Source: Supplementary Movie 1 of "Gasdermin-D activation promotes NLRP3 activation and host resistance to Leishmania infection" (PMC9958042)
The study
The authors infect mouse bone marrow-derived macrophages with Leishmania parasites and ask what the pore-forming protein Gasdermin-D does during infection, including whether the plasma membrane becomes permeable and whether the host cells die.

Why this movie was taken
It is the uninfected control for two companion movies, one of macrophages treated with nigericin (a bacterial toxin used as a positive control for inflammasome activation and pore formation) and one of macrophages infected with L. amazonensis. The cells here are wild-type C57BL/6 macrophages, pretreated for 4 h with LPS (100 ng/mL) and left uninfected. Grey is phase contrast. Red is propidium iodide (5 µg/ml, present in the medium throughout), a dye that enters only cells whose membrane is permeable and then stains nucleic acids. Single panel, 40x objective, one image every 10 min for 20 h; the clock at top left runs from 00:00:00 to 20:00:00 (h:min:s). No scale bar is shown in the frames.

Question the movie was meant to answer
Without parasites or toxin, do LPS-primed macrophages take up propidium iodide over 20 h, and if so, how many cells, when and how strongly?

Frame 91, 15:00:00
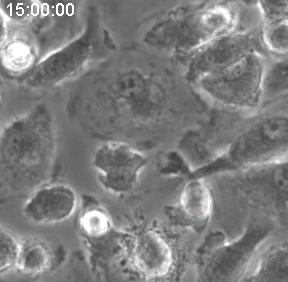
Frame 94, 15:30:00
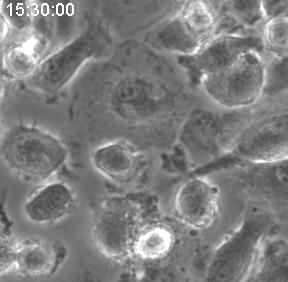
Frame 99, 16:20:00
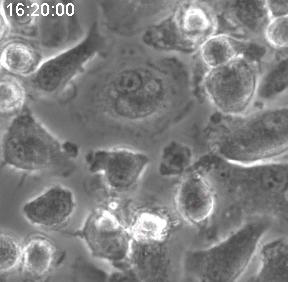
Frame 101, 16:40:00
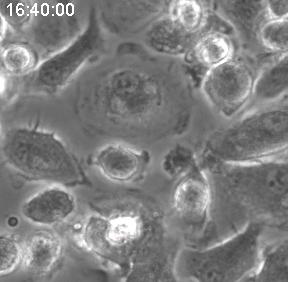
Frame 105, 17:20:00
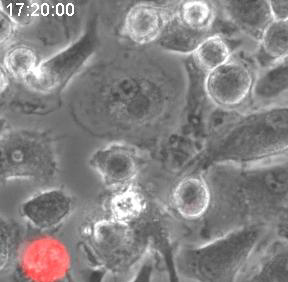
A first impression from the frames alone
One-frame collapse into a compact cell that largely excludes dye for 5 h. Seen: a broad sheet at 14:50 is a thick oval with a speckled fringe at 15:00. It becomes knobbly, never respreads and shows at most trace tint to 20:00. Established: apoptotic cells contract and bleb, and cultured corpses often become permeable later by secondary necrosis. Inference: this is probably early apoptosis held for at least 5 h without secondary necrosis, or a viable cell locked in contraction. LPS-primed macrophages express the lytic machinery, so a long non-lytic state is informative about which pathway runs by default.

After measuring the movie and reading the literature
A macrophage collapses yet stays dye-tight for hours
In an unchallenged culture, one flat macrophage shrank within about ten minutes into a bright knobbly ball that let in almost no death dye for five hours, most likely an ordinary dying cell, although no death marker was used.

What is missing comes first. This is one cell in one movie, with no caspase, annexin V or nuclear label, and those tests cannot be run on the film. That the cell is apoptotic is therefore an inference.

What is seen is solid. At 14:50 a broad sheet lies at the bottom centre; at 15:00 an oval sits in a ring of speckles covering the old footprint, and by 15:40-16:00 the body is bright and lumpy. Over the next 30 frames it neither respreads nor divides. The dye claim needed a check, because red added to white pixels cannot be seen. The red excess averages at most 0.9 grey levels, against 126 in a flooded cell, and simulated staining as weak as a peak of 20 would have raised the mean to 2-4. The cell was not flooded, nor stained like its neighbour; fainter traces cannot be excluded.

The likeliest cause is apoptosis before secondary necrosis (about 0.65). Published work shows wild-type macrophages blebbing before they take up PI, and membrane loss as a late event. A living, contracted cell remains a real rival (about 0.22). Several results weaken the death reading: the body does not shrink steadily; its late texture is no more fixed than that of three unflooded cells; and a smooth round neighbour also went for hours without dye. Drug-treated wild-type macrophages lyse sooner.

From about 17:40 the body touches or overlies a flat macrophage with its own nucleus. I first thought it was being carried. Their steps are only weakly correlated (r = 0.35, p = 0.12), so holding or engulfment is untested and given 0.3.

It was seen in 0 of 2 other movies, from sampled frames. In nigericin, cells redden at or before rounding; in the infected movie a contracting cell already held dye. In Movie 1, 1 of 2 fringe-type collapses was dye-free; the other had carried dye for hours. The reader's wider claim about a default death pathway in primed macrophages does not follow from one cell without comparison.

The source paper does not describe the event, though Fig. 2f at 20 h probably shows the body unmarked, beside several red cells outside the crop. Its LDH plot shows about 17-20% release in controls, so some background death is expected. Nearest is the etoposide work in PMC5216131; what remains new is one untreated cell that stayed tight longer. It is real, ordinary and of low interest.

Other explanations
1. Living cell locked in contraction (about 0.22). For: no dye, texture dynamics like unflooded cells, a smooth round neighbour that stays dye-free for hours. Against: lumpy bright surface, no respreading in 30 frames.
2. Failed or arrested mitosis (about 0.04). For: fast rounding with retraction fibres. Against: lumpy surface, no division in 5 h.
3. Death with dye hidden by white saturation (about 0.05). For: up to 32% of pixels near white. Against: simulated neighbour-level dye stays visible.
4. Floating cell landing on the sheet (about 0.04). For: 10-min gap, lower edge cut off. Against: the sheet vanishes at the same time and leaves a speckled footprint.
Modifier: wrapping or tethering by the flat nucleated macrophage next to it (about 0.3). For: overlap or contact at frames 107-121. Against: movement correlation not significant; no membrane label to show engulfment.

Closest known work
Nearest: PMC5216131 (opened in passages), time-lapse of etoposide-treated DFNA5/GSDME +/+ and -/- mouse macrophages. Same: blebbing before permeability. Differs: drug-induced, filmed from 90 to 240 min; wild type progresses to ballooning, knockouts not even after 8 h. What is left as new: one untreated, LPS-primed wild-type cell that contracts and stays dye-tight for 5 h, without markers.
PMC6505044 (opened): Gsdmd-/- macrophages bleb after Salmonella; in an induced caspase-1 line lacking GSDMD, blebbing precedes permeabilization. Differs: GSDMD absent, strong trigger.
PMC6288192 (opened): Jurkat cells bleb dynamically over 4 h after induction, similar in THP-1. Differs: cell type, trigger.
PMC8720079 (opened): GSDME shortens the blebbing, dye-negative phase in L929 cells.
PMC13716562 (opened): uninfected LPS-primed mouse macrophages hardly take up Sytox Green in long live imaging.
PMC6797504 (opened): cisplatin or doxorubicin makes mouse macrophages round, shrink and take up PI.
PMC7612538 (listing only): live tracking of corpse clearance in fly embryos.

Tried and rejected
The first automatic tracker drifted in late frames and a second segmentation lost the body; replaced by hand-seeded tracking. White saturation hiding the dye: tested, largely rejected. Late texture stability as a sign of death: seemed supportive but failed its control, unflooded cells being equally stable; withdrawn. Body carried by the flat neighbour: looked likely by eye, motion test weak (r = 0.35, p = 0.12); lowered from 0.6 to 0.3. Dye-free copy in Movies 2 and 3: none in sampled frames. Searches found no exact match.

